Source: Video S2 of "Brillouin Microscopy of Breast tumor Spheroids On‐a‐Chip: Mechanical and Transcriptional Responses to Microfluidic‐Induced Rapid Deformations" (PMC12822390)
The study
The authors push spheroids of MCF10.DCIS.com cells (a human model of breast ductal carcinoma in situ) through microfluidic constrictions and combine this with Brillouin and Raman microscopy to study how multicellular aggregates respond to deformation.

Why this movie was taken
It belongs to the tests of the deformation device, in which narrow channels (40 µm wide, 190 µm high, 300 µm long) alternate with wide ones (200 µm). The device has eight constrictions; only part of it is in view. Medium flows at 3 ml/h. Brightfield, single panel, no fluorescent marker; the dark object at the left in the first frame is the spheroid. Treatment is uncertain: ROCK 1/2 inhibitor (100 nM, 24 h) if S2, none stated if S1, RhoA activator CN03 (10 µg/ml, 24 h) if S3. Printed clock 0.08 to 2.53 s, about 6 ms per frame. Scale bar 100 µm.

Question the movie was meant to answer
How does the spheroid move and change shape in the constricted device, and how long does it spend in each part?

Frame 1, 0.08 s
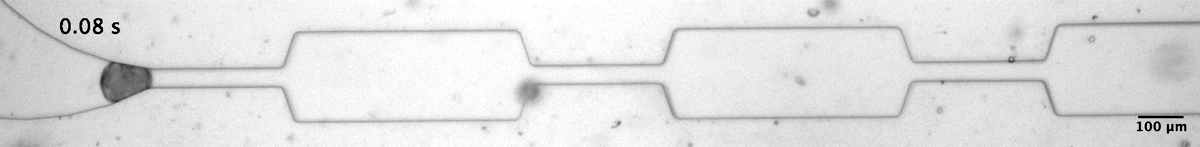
The spheroid is a ball of MCF10.DCIS.com breast carcinoma cells, and the medium is now pressing it into the mouth of the first constriction. Its flanks lie flush against the converging walls, making it a wedge roughly 110–115 µm long and about 90 µm across at its broad rear, while its front bulges slightly into the 40 µm entrance. Because it fills the passage from side to side, pressure probably builds behind it, opposed by its stiffness and by wall friction, although medium may still slip above or below it.

In such aggregates, cadherin junctions generally hold cells together, while actomyosin cortices, nuclei and any matrix between cells resist deformation. RhoA, acting through ROCK, sets cortical tension, so inhibiting or activating this pathway should alter how readily the tissue yields; which treatment applies here is uncertain. Over about 2.5 s, mostly passive viscoelastic behaviour is expected, with cells stretching and perhaps sliding past one another, since remodelling the cytoskeleton or transcription takes longer.

The alternating narrow and wide segments test how fast the tissue enters, how far it recovers, and whether repeated squeezing makes it easier to deform. So far it appears cohesive, with a smooth outline and no shed cells, though individual cells are not resolved and any expansion along the 190 µm channel height is hidden.

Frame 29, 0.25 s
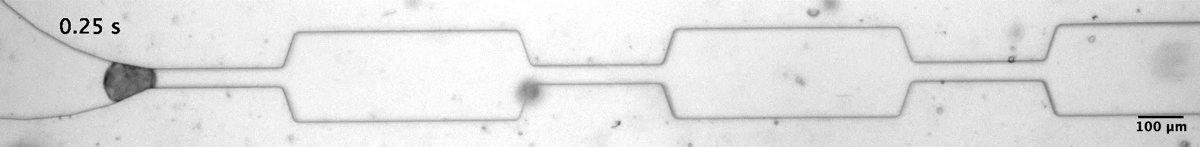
The spheroid first rocks in the mouth and then creeps into the constriction, so its tissue yields both elastically and slowly under a sustained push. At about 0.09 s and again at 0.11 s the whole body springs back by 3–5 µm, front and rear together, and regains the ground within about 10 ms, while the channel walls stay still. A fluctuating driving pressure acting on springy tissue could do this, although misordered frames cannot be excluded for so brief an event.

Over the full 0.17 s the front gains about 9–10 µm and the rear about 6–7 µm, so the cell mass lengthens by a few micrometres. After the last recoil the front's speed falls steadily, from well over 50 µm/s to about 40 µm/s.

At 3 ml/h, medium in an unobstructed 40 × 190 µm channel would average roughly 0.1 m/s. The spheroid is therefore held back strongly by its own resistance to shape change and by friction at its flanks, while medium may pass above or below it. Cells at the narrowing front are probably stretching lengthwise while junctions keep neighbours together. The outline stays smooth and no cells detach. Creep this slow fits a viscoelastic aggregate, but without a control it does not identify the treatment.

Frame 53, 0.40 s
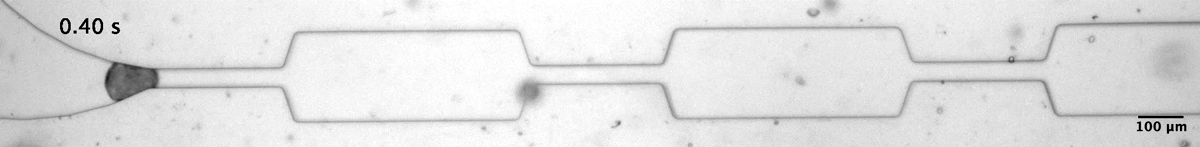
The spheroid is still held at the entrance, creeping forward more slowly as its tissue resists the narrowing. Over 0.15 s its front advances about 5 µm and its rear about 3 µm, so the front averages roughly 30 µm/s, against nearly 60 µm/s over the previous interval. The speed falls smoothly and is almost constant by the end, and the tissue lengthens by roughly 2 µm.

A fast first yield followed by slower creep is what a viscoelastic aggregate would do under a sustained load. Spheroids drawn into microchannels at constant suction, including ones made of related MCF10A cells, show such an initial elastic deformation followed by a viscous response (PMC10045894). Increasing wall contact could also slow the advance here.

The leading cells now reach about 16 µm into the 40 µm channel with a blunt front, flatter than a half-circle, because the tissue follows the walls inward. Coarse patches inside the tissue keep their arrangement and no cells detach, so there is no visible sign of large-scale mixing or junction failure.

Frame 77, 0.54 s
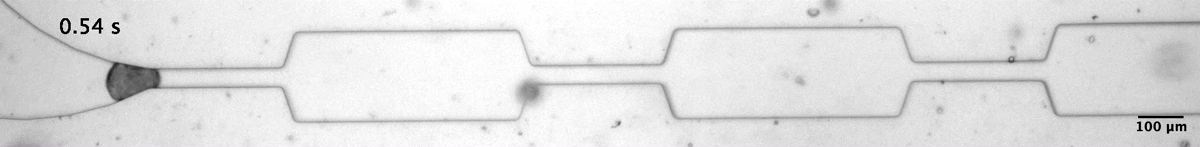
The spheroid keeps creeping into the first constriction at an almost constant rate, so its tissue is still yielding without breaking through. Over 0.14 s its front advances about 4 µm and its rear about 2 µm. The front's average of roughly 30 µm/s matches the previous interval, so the earlier slowing has levelled off. Steady creep after a fast first yield suggests a viscous contribution, probably from stretching cells, gradual junction slip or fluid squeezed between cells, but sliding against wall friction could look the same.

The leading cells now reach about 20 µm into the channel, still with a blunt front flatter than a half-circle, so their advance is guided by the converging walls more than by a free rounded cap.

The front outpaces the rear, consistent with slight lengthening as the tissue narrows. The coarse patches keep their arrangement and no cells detach, so cohesion appears to hold.

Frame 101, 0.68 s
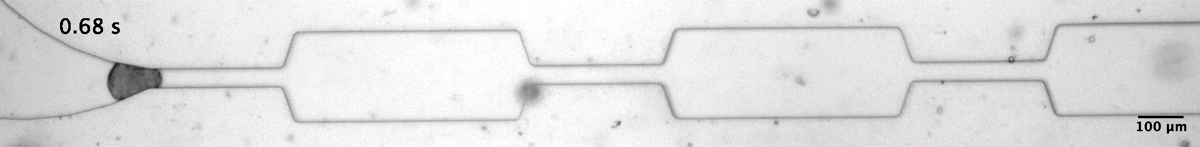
The spheroid is still stalled at the first constriction, and its tissue continues the same slow creep without breaking through. Over 0.14 s its front advances about 3–4 µm and its rear about 2 µm in small, even steps. The front's average of roughly 25 µm/s is not clearly different from the previous interval, and any lengthening is near the measurement limit. At least 0.6 s has now been spent at this entrance.

The rear of the cell mass remains a smooth dome bulging upstream. The load has therefore not flattened or dented it, probably because junctions and cortical tension let the aggregate carry the push as one body. Most of the tissue still lies in the funnel, where the broad rear has yet to narrow and probably supplies much of the resistance, along with wall friction. The coarse internal patches stay in place and no cells detach. Slow junction slip, cell stretching and wall sliding remain indistinguishable.

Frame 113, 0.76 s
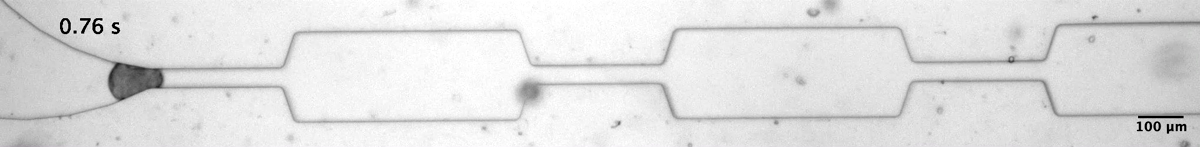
The spheroid lurches forward slightly and then slips back toward slow creep, still lodged at the first constriction. Between about 0.69 and 0.73 s its front gains about 2 µm at roughly 50 µm/s, double the previous rate. The rear moves with it, and the speed then eases to about 35–40 µm/s. Over the whole 0.08 s the front advances about 3 µm and the rear about 2 µm. Entry has now lasted at least 0.68 s.

Because front and rear surge together, the body as a whole probably slid a little along the walls or felt a brief rise in pressure; a small local yield among the cells is also possible. The step is tiny and does not run on into a breakthrough, so it gives no sign of wholesale junction failure. The remaining load is probably dissipated gradually, as cells deform, neighbouring cells slip slightly, interstitial fluid is squeezed and the flanks drag along the walls.

The broad rear still has to narrow, so it probably continues to limit entry. Its smooth dome persists and no cells detach, consistent with a cohesive aggregate. This behaviour alone cannot tell us whether actomyosin tension has been altered.

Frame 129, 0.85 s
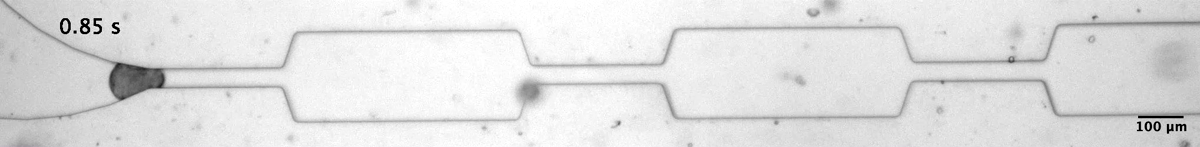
The spheroid remains lodged at the first constriction, and its tissue is settling back from the small lurch into slow creep. Over 0.09 s its front advances about 3 µm and its rear about 2 µm, so the front averages just over 30 µm/s and is slowing. Its time at this entrance now reaches at least 0.77 s.

The extra speed gained in the lurch is fading, which suggests that the push and the tissue's resistance are returning to near balance; the lurch did not permanently loosen the grip. A purely elastic aggregate under constant load would be expected to settle, so continued creep favours some viscous loss within the tissue or slow sliding along the walls, although a rising driving pressure could also sustain it.

The broad rear still lies roughly 95 µm upstream of the straight channel. At just over 20 µm/s it would need some 4 s to get in, so quicker passage would require the tissue's resistance or wall grip to fall as the rear narrows. The outline stays smooth and no cells detach.

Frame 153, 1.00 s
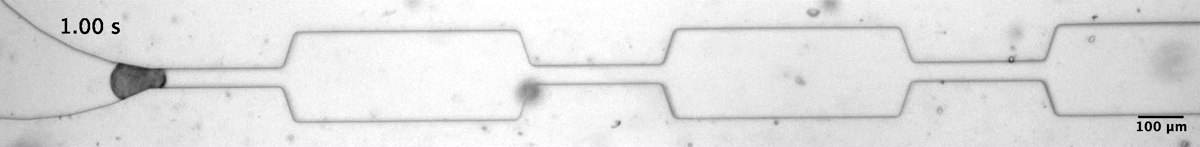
The spheroid remains stuck at the first constriction, still creeping inward as one cohesive body and now at its slowest. Over 0.15 s its front advances about 3–4 µm and its rear about 2–3 µm. That is roughly 24 µm/s at the front, against just over 30 µm/s before. Its stay at this entrance is now at least 0.92 s.

Resistance has therefore risen slightly relative to the push, probably because more of the flanks press on the walls and the wider rear is wedged deeper. A fading elastic response after the small lurch, or a slight fall in driving pressure, would look similar. Either way, the fall in resistance needed for rapid passage has not begun.

The leading cells now fill roughly 30 µm of the narrow channel, while the rear keeps its smooth dome. No cells detach, so cell-cell adhesion appears to hold under nearly a second of sustained load.

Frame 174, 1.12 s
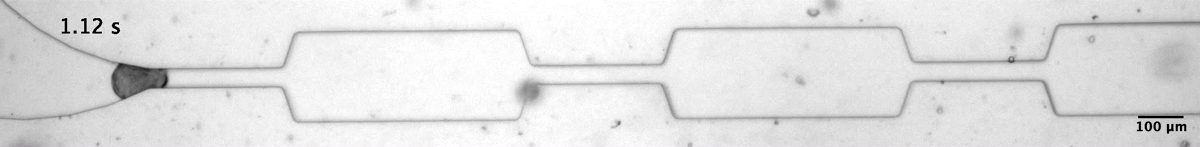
The spheroid is still wedged at the first constriction, but the slowest phase is over and its creep is beginning to quicken slightly. Over 0.12 s its front advances about 3–4 µm and its rear about 2–3 µm, with no jump between. The front rises from about 25 to just over 30 µm/s. Its stay at this entrance is now at least 1.04 s.

This gentle recovery suggests that resistance has stopped growing, probably because the broad rear has narrowed to about 80 µm and has less still to lose, although driving pressure could be rising.

Where the rear dome meets the wall, the edge of the tissue seems to shift downstream by about as much as the rear itself. This is close to the measurement limit, but it hints that the flanks are sliding rather than firmly gripping, with friction and the cost of narrowing the broad rear together probably setting the pace. The leading cells fill about 35 µm of channel, and none detach, so the aggregate remains cohesive.

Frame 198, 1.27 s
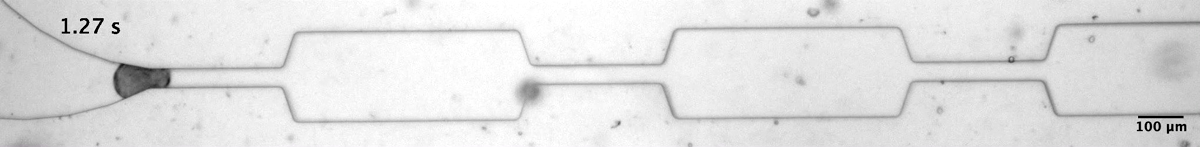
The spheroid is now speeding up in the first constriction as one cohesive cell mass. Over 0.15 s its front advances about 5–6 µm and its rear about 4 µm. The front averages nearly 40 µm/s, against 27 µm/s before, and reaches about 50 µm/s by the end. Resistance is probably beginning to ease as the broad rear narrows, but a rising driving pressure would look the same.

The rear edge of wall contact also shifts downstream by about 4 µm, which strengthens the hint that the flanks are sliding. Front and rear move almost together, so the tissue lengthens by only about 1 µm. Since the start, the area it covers in the image plane has shrunk by about 9%. Rearrangement within the plane cannot explain that loss, so the tissue has probably expanded along the hidden channel height, lost some fluid, or both.

The leading cells now fill about 40 µm of channel, and none detach. Entry has lasted at least 1.19 s.

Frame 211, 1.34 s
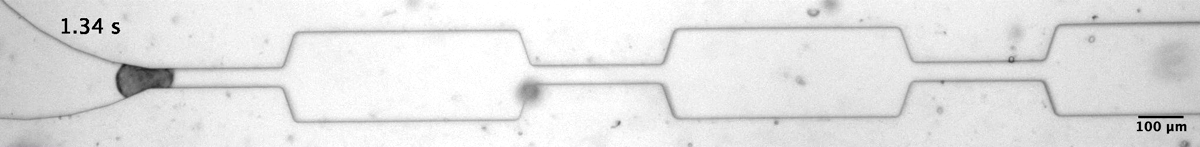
The spheroid is now entering the first constriction clearly faster, so resistance is falling relative to the push. In 0.07 s its front advances about 6–7 µm and its rear about 5 µm, roughly 85 and 63 µm/s, about twice the previous rates. This continues the speed-up under way in the last interval. The speed grows smoothly, which argues against sudden junction rupture or an abrupt release from the walls.

The broad rear probably governs this change: as it slides down the funnel, less tissue remains to be narrowed. Weakening wall grip or rising upstream pressure could also contribute. The leading cells fill about 45 µm of channel, and the rear dome lies roughly 80 µm upstream of it, so the earlier estimate of some 4 s to enter is now too long. The outline stays smooth and no cells detach. Entry has lasted at least 1.26 s.

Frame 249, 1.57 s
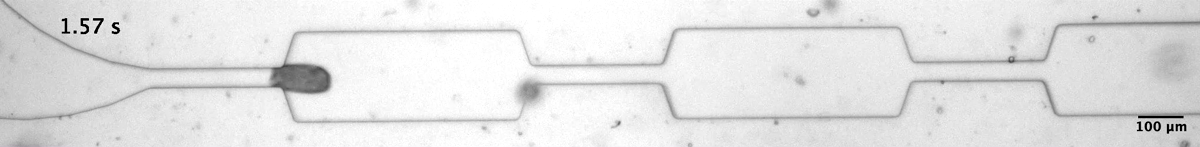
The spheroid breaks through the first constriction: once its broad rear has narrowed enough, the tissue's resistance to further narrowing no longer stops it. The front accelerates smoothly from just over 100 µm/s to nearly 300 µm/s by 1.46 s, about 500 µm/s by 1.49 s and then about 4 mm/s. Entry took at least 1.4 s, but crossing the straight channel took under 0.1 s. Such a jump in speed with both flanks still against the walls suggests that narrowing the rear, more than wall friction, set the earlier pace.

The plug nevertheless holds near 4–5 mm/s inside the channel, far below the roughly 0.1 m/s that unobstructed medium would average. Wall drag, medium passing above and below, or slow recovery of the pumped flow must still hold it back.

At 1.54 s the whole cell mass is a 40 µm wide plug about 140 µm long, lengthened from some 115 µm, yet the area it covers has fallen by nearly a fifth. It has therefore probably bulged along the channel height or lost fluid. By 1.57 s the emerging part has widened to about 60 µm and the body has shortened to roughly 130 µm, with the tail still in the channel. Recovery this fast points to stored elastic strain, probably in cell cortices and nuclei, though decelerating flow could also broaden it. Cohesion persists, with no shed cells visible.

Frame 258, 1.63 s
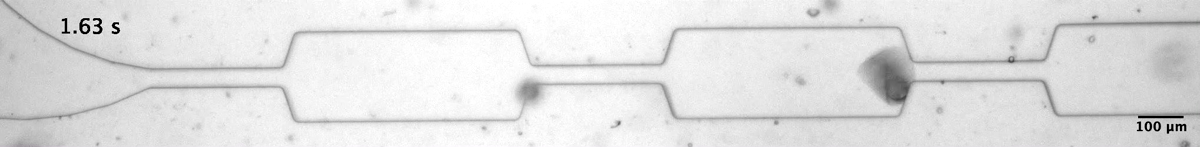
The spheroid passes the second constriction in about 0.04 s, after needing at least 1.4 s just to enter the first. It crosses the wide chamber in about 10 ms and is still only about 65 µm wide at the second mouth, against 90 µm originally. Its early rebound was therefore partial, and this leftover narrowing means less tissue has to be squeezed. Its rear slips in within roughly 15 ms, and the plug lengthens again to about 140 µm. Retained shape, higher approach speed and pressure stored upstream during the jam could all speed entry, so faster passage does not by itself show that the tissue has softened.

Inside the channel, lengthwise streaks suggest that cells are stretched along the flow, though motion blur could add to them. On leaving, the cell mass drifts off axis and tilts, then meets the third mouth askew against its side wall. Blur prevents judging its shape there, but it stays in one piece, with no shed cells visible.

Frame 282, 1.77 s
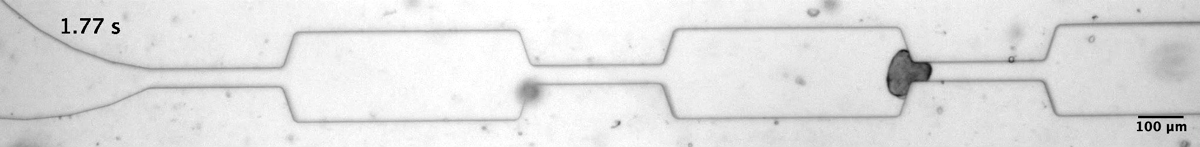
The spheroid jams at the third constriction, having turned so that its long side spans the mouth. It struck at about 40 mm/s and stopped within a frame or two without breaking. At 1.65 s it measures about 115 µm across but only about 80 µm along the flow, so far more tissue must narrow than at the second mouth. That second fast passage therefore probably depended largely on shape and alignment rather than lasting softening.

The leading cells form a tongue nearly 20 µm long by 1.65 s, then creep to about 36 µm, at about 200 µm/s initially and just over 100 µm/s later. A fast, probably largely elastic entry followed by slower creep again fits viscoelastic tissue. The rear advances only about 2–3 µm, rounding from a flat face into a dome, while the body narrows to about 100 µm. Cells are therefore drawn inward from the flanks, stretching and perhaps slipping past one another.

The front creeps about five times faster than during most of the first entry, but different geometry, pressure and deformation history prevent equating this with softening. The tissue remains in one piece, without visible shedding.

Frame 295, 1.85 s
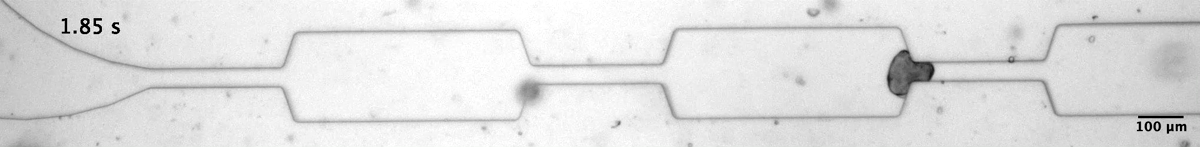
The spheroid remains jammed at the third constriction, and its tissue enters ever more slowly. Over 0.08 s the tongue of leading cells lengthens by about 4–5 µm to just over 40 µm. That is roughly 50–60 µm/s, about half the preceding rate, with no sudden step. This continued decay matches the first entry, where early yielding gave way to slower creep, and suggests that much of the quick, probably elastic response is spent. Viscous losses within the tissue and growing wall drag probably now set the pace, although a falling driving pressure could also contribute.

The rear barely moves, while one flank of the broad body draws in by perhaps 3–4 µm, near the measurement limit. The tongue is therefore probably fed by cells pulled sideways toward the mouth, stretching or slipping past neighbours, rather than by the whole aggregate sliding forward. Most of the tissue still lies outside the channel and must narrow. No cells visibly detach after at least 0.2 s here.

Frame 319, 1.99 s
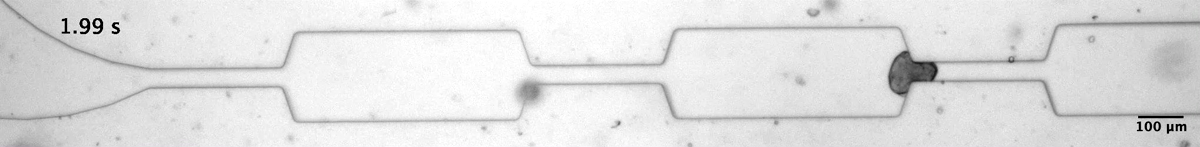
The spheroid stays jammed at the third constriction, but its tissue now creeps inward at a nearly steady rate, so the slowing seen in the last note has levelled off. Over 0.14 s the tongue of leading cells advances about 7 µm in even steps, to just under 50 µm, or roughly 50 µm/s against 50–60 µm/s before. The first entry followed the same sequence of quick yield and then near-constant creep, which points again to viscous losses, probably from cell stretching, junction slip or squeezed interstitial fluid, although wall sliding at steady pressure would look similar.

The rear now advances about 2 µm, and the broad body narrows by a few micrometres to about 94 µm, mostly along one flank. Cells therefore still seem to feed the tongue largely from the sides, lengthening the aggregate by about 5 µm. Its smooth outline persists and no cells visibly detach after at least 0.34 s here.

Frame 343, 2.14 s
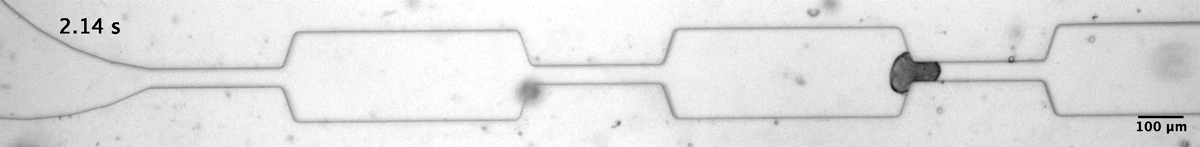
The spheroid is still jammed at the third constriction, and its tissue keeps creeping inward at a nearly steady rate. Over 0.15 s the tongue of leading cells advances about 7 µm in small, even steps, to roughly 55 µm. At 45–50 µm/s this matches the previous interval, so the tissue is neither stalling nor giving way.

The rear follows by about 3 µm, and the broad body narrows by about 4–5 µm, to about 90 µm. Cells there are probably still being drawn toward the mouth, stretching or slipping past neighbours, and the aggregate lengthens by about 4 µm.

At the first constriction the spheroid was already speeding up before its leading cells filled 45 µm of channel; here they have passed that depth without acceleration. This supports the width of tissue still outside, rather than depth of entry, as the main brake, although this mouth is also more abrupt. No cells visibly detach after at least 0.49 s here.

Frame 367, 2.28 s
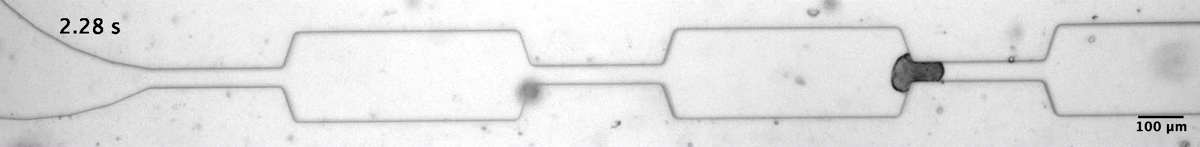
The spheroid is still jammed at the third constriction, and its tissue keeps flowing into the channel at nearly the same slow rate. Over 0.14 s the tongue of leading cells advances about 8 µm in even steps, to just over 60 µm, or about 55 µm/s. The rear follows by about 3–4 µm and the broad body narrows by about 5 µm, to the mid-80s, so the aggregate lengthens by roughly 4–5 µm. Both flanks now draw in.

A dark spot inside the tongue advances only about 5 µm, clearly less than the front, and other coarse patches nearer the mouth also move more slowly than those near the tip. Tissue already in the channel is therefore probably still stretching, with cells elongating or slipping past one another, rather than sliding in as a rigid plug. Patches near the floor or roof could also lag through wall drag.

The speed-up seen at the first mouth has not begun here after at least 0.63 s, and no cells visibly detach.

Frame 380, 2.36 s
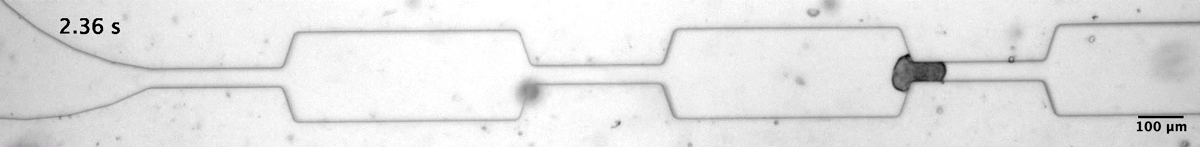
The spheroid is still jammed at the third constriction, and its tissue keeps creeping inward with no breakthrough. Over 0.08 s the tongue of leading cells advances about 4 µm in small steps, to roughly 65 µm. At about 55 µm/s this is only slightly above the 50 µm/s seen since about 1.9 s, so the balance between push and resistance has barely changed. The rear follows by about 2 µm, leaving about 2 µm of lengthening.

The broad body narrows by about 3 µm, to just over 80 µm, mainly on the flank that has been drawing in. There, a small corner of tissue against the wall becomes more compact and darker, probably because cells are crowded or folded as they are pulled round the edge of the mouth, though a tilt could also darken it.

The inner dark spot again lags the front, moving only 1–2 µm, which supports continued stretching within the tongue. After at least 0.71 s here, no cells visibly detach.

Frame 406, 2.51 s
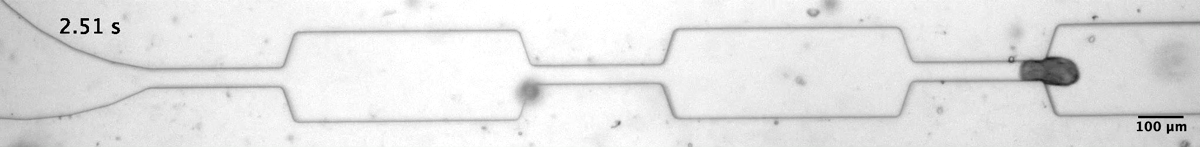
The spheroid breaks through the third constriction, again releasing once the tissue outside the mouth has narrowed enough. The tongue of leading cells speeds up from about 50 to over 100 µm/s, then roughly 300 µm/s just before 2.46 s, as the broad body shrinks from about 80 to the mid-60s µm. That is close to the width at which it slipped quickly into the second mouth, strengthening the view that narrowing the rear sets the pace, though falling wall grip could contribute. Entry took about 0.8 s; transit afterwards reaches several mm/s.

At 2.49 s the whole aggregate is a plug about 135 µm long, with lengthwise streaks suggesting stretched cells, though motion blur may add to them. By 2.51 s its emerging head has widened to about 60 µm while the tail remains in the channel, repeating the rapid, partial rebound after the first exit. No shed cells are visible. The shorter jam need not mean softening, because starting shape and pressure differed.

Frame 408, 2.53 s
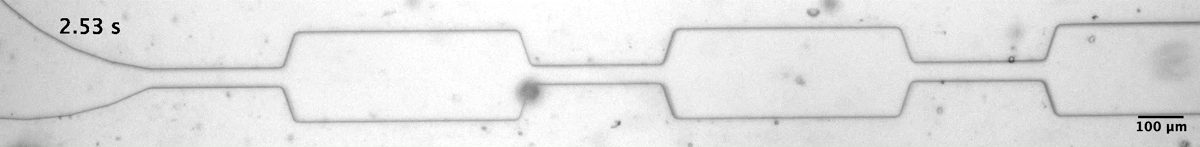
The spheroid leaves the third constriction and is swept out of view as one body, now carried by the medium instead of limited by its own resistance. Its centre moves about 180 µm in roughly 6 ms, near 30 mm/s, and it is gone by the next frame. The pumped flow should average about 22 mm/s in a 200 × 190 µm chamber and more along the axis, so this speed fits a freely carried aggregate, perhaps helped by released pressure.

As the tail clears the channel, its narrow neck disappears and the body spans about 75–80 µm across the flow, against 65 µm at the emerging head. This suggests further elastic rebound, but tilt and motion blur inflate the span and hide the true length.

No cell fragments appear behind it, so adhesion seems to have held. Nearly all of the recorded time went into two entries, about 1.4 and 0.8 s; full recovery, the remaining constrictions and the treatment's effect cannot be judged here.

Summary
The spheroid behaves as a cohesive viscoelastic body: medium pushes it, while its resistance to narrowing and wall friction hold it back. After rocking back briefly twice by 3–5 µm near 0.1 s, it creeps into the first constriction at over 50 µm/s, falling to about 30 µm/s. A small lurch at about 0.7 s fades, the creep is slowest (about 24 µm/s) near 0.95 s, and it then accelerates smoothly as its broad rear narrows. It breaks through near 1.49 s as a plug about 140 µm long and widens within tens of milliseconds on leaving. Still narrow and roughly aligned, it passes the second constriction by 1.63 s. It then turns, meets the third mouth broadside by about 1.65 s and jams again. A tongue of leading cells advances at 200 µm/s, falling to roughly 50 µm/s, while the outer body narrows from about 115 to the mid-60s µm. Release follows at about 2.46 s, and the spheroid is swept away by 2.53 s. Cells probably stretch and slip past neighbours, resisted by cortices and nuclei, while junctions hold them together. No shedding is visible, though individual cells are unresolved.

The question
The movie answers this partly. Motion and residence times are clear for three of the eight constrictions. The first entry takes at least 1.4 s (its start is not recorded) and the channel then under 0.1 s. The second passage takes about 0.04 s. The third entry takes about 0.8 s (1.65–2.46 s), with exit by 2.53 s. Wide chambers take only about 10–20 ms when the next mouth does not jam. Shape changes from a wedge (0.08–1.34 s) to a plug (1.54 s), a broad body with a tongue (1.99 s), a plug again (2.49 s), and a partly rebounded body (2.51–2.53 s). In the paper's two other recordings of this device, a spheroid needed roughly 0.8 s in one and under 0.1 s in the other to enter the first constriction, and neither jammed again. Their treatments cannot be matched to the files here, so these single spheroids do not show a treatment effect. Fast stages are blurred and channel height is hidden.

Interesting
1. Orientation appears to govern jamming. The same spheroid passed the second mouth lengthwise in 0.04 s but stalled broadside at the third, although it approached both at about 40 mm/s. Spheroids in the two other recordings met the later mouths roughly lengthwise and did not stall, so residence time alone may misreport stiffness. I am fairly confident, although pressure and off-axis position also differed. Test: record pressure and compare entry angles across many spheroids.

2. Shape recovery is fast but incomplete. It was about 65 µm wide at the second mouth and about 115 × 80 µm at the third, against roughly 112 × 90 µm at the start. The area it covers fell by nearly a fifth inside the first channel and had returned to over 90% by the third mouth, which suggests reversible bulging along the channel height or fluid exchange. Confidence is moderate, since flow, impact and tilt also alter shape. Test: stop the flow after one constriction and track labelled nuclei in 3D.

3. The tongue at the third mouth stretched while it advanced. A dark spot moved about 5 µm while the front moved 8 µm (2.14–2.28 s), and patches near the mouth lagged those near the tip. Cells may keep elongating or exchanging neighbours inside the channel. Confidence is low to moderate: wall drag on surface patches would look similar. Test: image membranes and nuclei at several depths, with and without weakened cadherin adhesion.

